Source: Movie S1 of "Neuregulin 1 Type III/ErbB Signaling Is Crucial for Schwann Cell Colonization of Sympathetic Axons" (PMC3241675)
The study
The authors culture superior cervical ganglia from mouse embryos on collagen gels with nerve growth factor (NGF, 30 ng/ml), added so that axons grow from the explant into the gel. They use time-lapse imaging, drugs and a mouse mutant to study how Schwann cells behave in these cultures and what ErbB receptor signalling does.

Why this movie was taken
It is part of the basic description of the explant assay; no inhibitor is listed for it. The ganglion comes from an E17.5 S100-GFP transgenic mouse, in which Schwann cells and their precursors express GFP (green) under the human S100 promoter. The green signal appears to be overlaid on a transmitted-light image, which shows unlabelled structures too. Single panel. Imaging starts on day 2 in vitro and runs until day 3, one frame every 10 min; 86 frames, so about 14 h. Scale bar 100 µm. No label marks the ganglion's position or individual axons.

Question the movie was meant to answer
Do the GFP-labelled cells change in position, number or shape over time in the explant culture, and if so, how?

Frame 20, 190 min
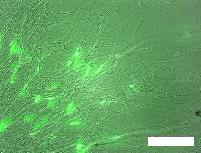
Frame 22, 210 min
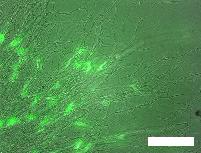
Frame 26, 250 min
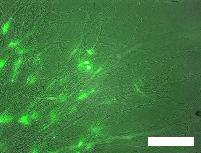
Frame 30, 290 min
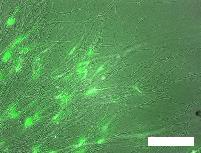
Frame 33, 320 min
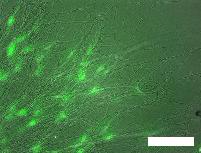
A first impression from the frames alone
The leader's stall site becomes a lasting junction where later glia also stop, branch and divide. The slender leader stalls with branched processes from about 190 to 360 min. A distinct bend and three-way fibre junction are visible at that same place from about 420-500 min. The next glial cell then stops there, branches at about 480-500 min and divides at about 550 min, and a probable daughter returns there at 800 min. Axons are known to guide glia. What the background does not explain is repeated use of one node. Inference: either a pre-existing axon crossing arrests glia, or the first glial cell gathers loose axons into a junction that becomes a decision and division site. The fibre also becomes easier to see after the leader passes, but changing haze could contribute.

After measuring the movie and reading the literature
Migrating glia pause and divide at fibre fork
In one culture, a leading glial cell stalled for about three hours at a spot that became a lasting three-way fork of fibres, and the next glial cell paused and divided there, but only one of about twelve divisions in the movie was at this spot and what caused the pauses is untested.

What could not be tested comes first. There is no axon label, no fork-versus-straight comparison across cells and no ablation, so nothing here shows why cells paused. It is one fork in one movie, and the full sequence was seen in none of four other movies opened.

What is seen is clear. As Schwann cells spread from a sympathetic ganglion, one slender leader ran outward at about 1 µm/min and then nearly stopped for about three hours (frames 18-38), with short branched processes. It left along a new direction, and the spot became a three-way fibre meeting point that lasted to the end. The follower arrived at frame 50, put out processes, rounded at frame 55 and was two daughters at frame 56. One daughter spread over the fork, went out along the north-east arm, turned round and was back at frame 81. Thus 3 of 3 tracked arrivals slowed here; two of the three are mother and daughter. Drift does not explain it.

Was the fork there first? Not settled. Before the leader arrived only the inner fibre was clear. The north-east line was marginal (95th percentile of random lines) and then weaker (76th-78th) before any cell used it; neither south-east segment exceeded chance. The far south-east arm appeared as the leader moved off, dipped, then strengthened. The north-east arm stayed more contrasty after the daughter left (0.70 against 0.25-0.40). That could be glia gathering axons, a trailing GFP-filled process, or axons growing and zippering by themselves. One bystander fibre was flat, one faded and one varied, so the imaging control is thin.

Is the fork special? The leader paused again at a second fork, but the daughter also paused about an hour on a straight fibre. For division the count is against: about 1 of 12 visible divisions was here, and the follower's 30-50 min stop is what entry into mitosis would give. S6 shows multi-process glia at fibre convergences and divisions nearby, untracked.

In the parts read, the paper uses this movie only to show migration. Fig. 1C-D shows bundle forks with nuclei near and away from them; Fig. 5 shows branching networks where glia are scarce. Figs 2-4 concern drug endpoints and were not opened. The nearest opened work, axon zippering, explains how forks can form without glia; what remains new is a single description of successive glia pausing at one fork.

Verdict: observation confirmed; its cause cannot be told from this movie; division site claim not supported.

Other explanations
(a) Glia gather loose fibres into the fork. For: SE becomes detectable as the leader extends there; NE stays at 0.70 after the daughter leaves, against 0.25-0.40 before, while bystander b2 is flat. Against: a GFP-filled trailing process gives the same signal; one arm in one movie; bystander b1 changed by itself. About 0.25.
(b) Axons grow in or zipper together without glia while the leader waits. For: SE-far first appears at frames 39-46, as the leader leaves; junction formation by zippering is described in PMC5478281. Against: no axon tip seen. About 0.25.
(c) The fork promotes division. About 1 of 12 divisions; pre-mitotic rounding suffices. About 0.03.
(d) Drift, haze or compression: rejected for cell behaviour; could affect fibre visibility, which is why the fork's order of appearance is not settled.

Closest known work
Nearest opened: PMC5478281 (passages), axon zippering in olfactory explants. Same: explant axons form junctions that reach a stable position without glia driving them; a travelling ensheathing cell is outlined in one figure. Differs: no glial pause or division at junctions in the passages read. Left as new: one described instance of successive glia pausing at one fork.
PMC4214607 (passages), zebrafish lateral line: Schwann cells maintain fasciculation and follow axons; regeneration in vivo, no repeated use of a fork in passages read.
PMC3445819 (passages), same group and SCG assay: migration along axons; no fork or pause found.
PMC7642122 and PMC7619237 (search openings only): branching in migrating interneurons; shape through mitosis.
PMC3544780 (group's follow-up commentary): could not be opened, so it may contain more.

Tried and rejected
Stage drift. Green-minus-red separation of glia from fibres: chroma is stored in coarse blocks. A first claim that inner and NE fibres clearly precede the leader: withdrawn for NE, which is at the 95th, 92nd, 78th and 76th percentile in successive windows. Haze as sole cause of later fibre contrast: b2 flat, but b1 lost and b3 variable, so the control is thin. Automatic mitosis count: 159 blobs include repeats and debris, so about 12 is a by-eye figure. Leader track at frames 45-52 may mix body and process. Searches found no direct report of glia pausing or dividing at axon forks.

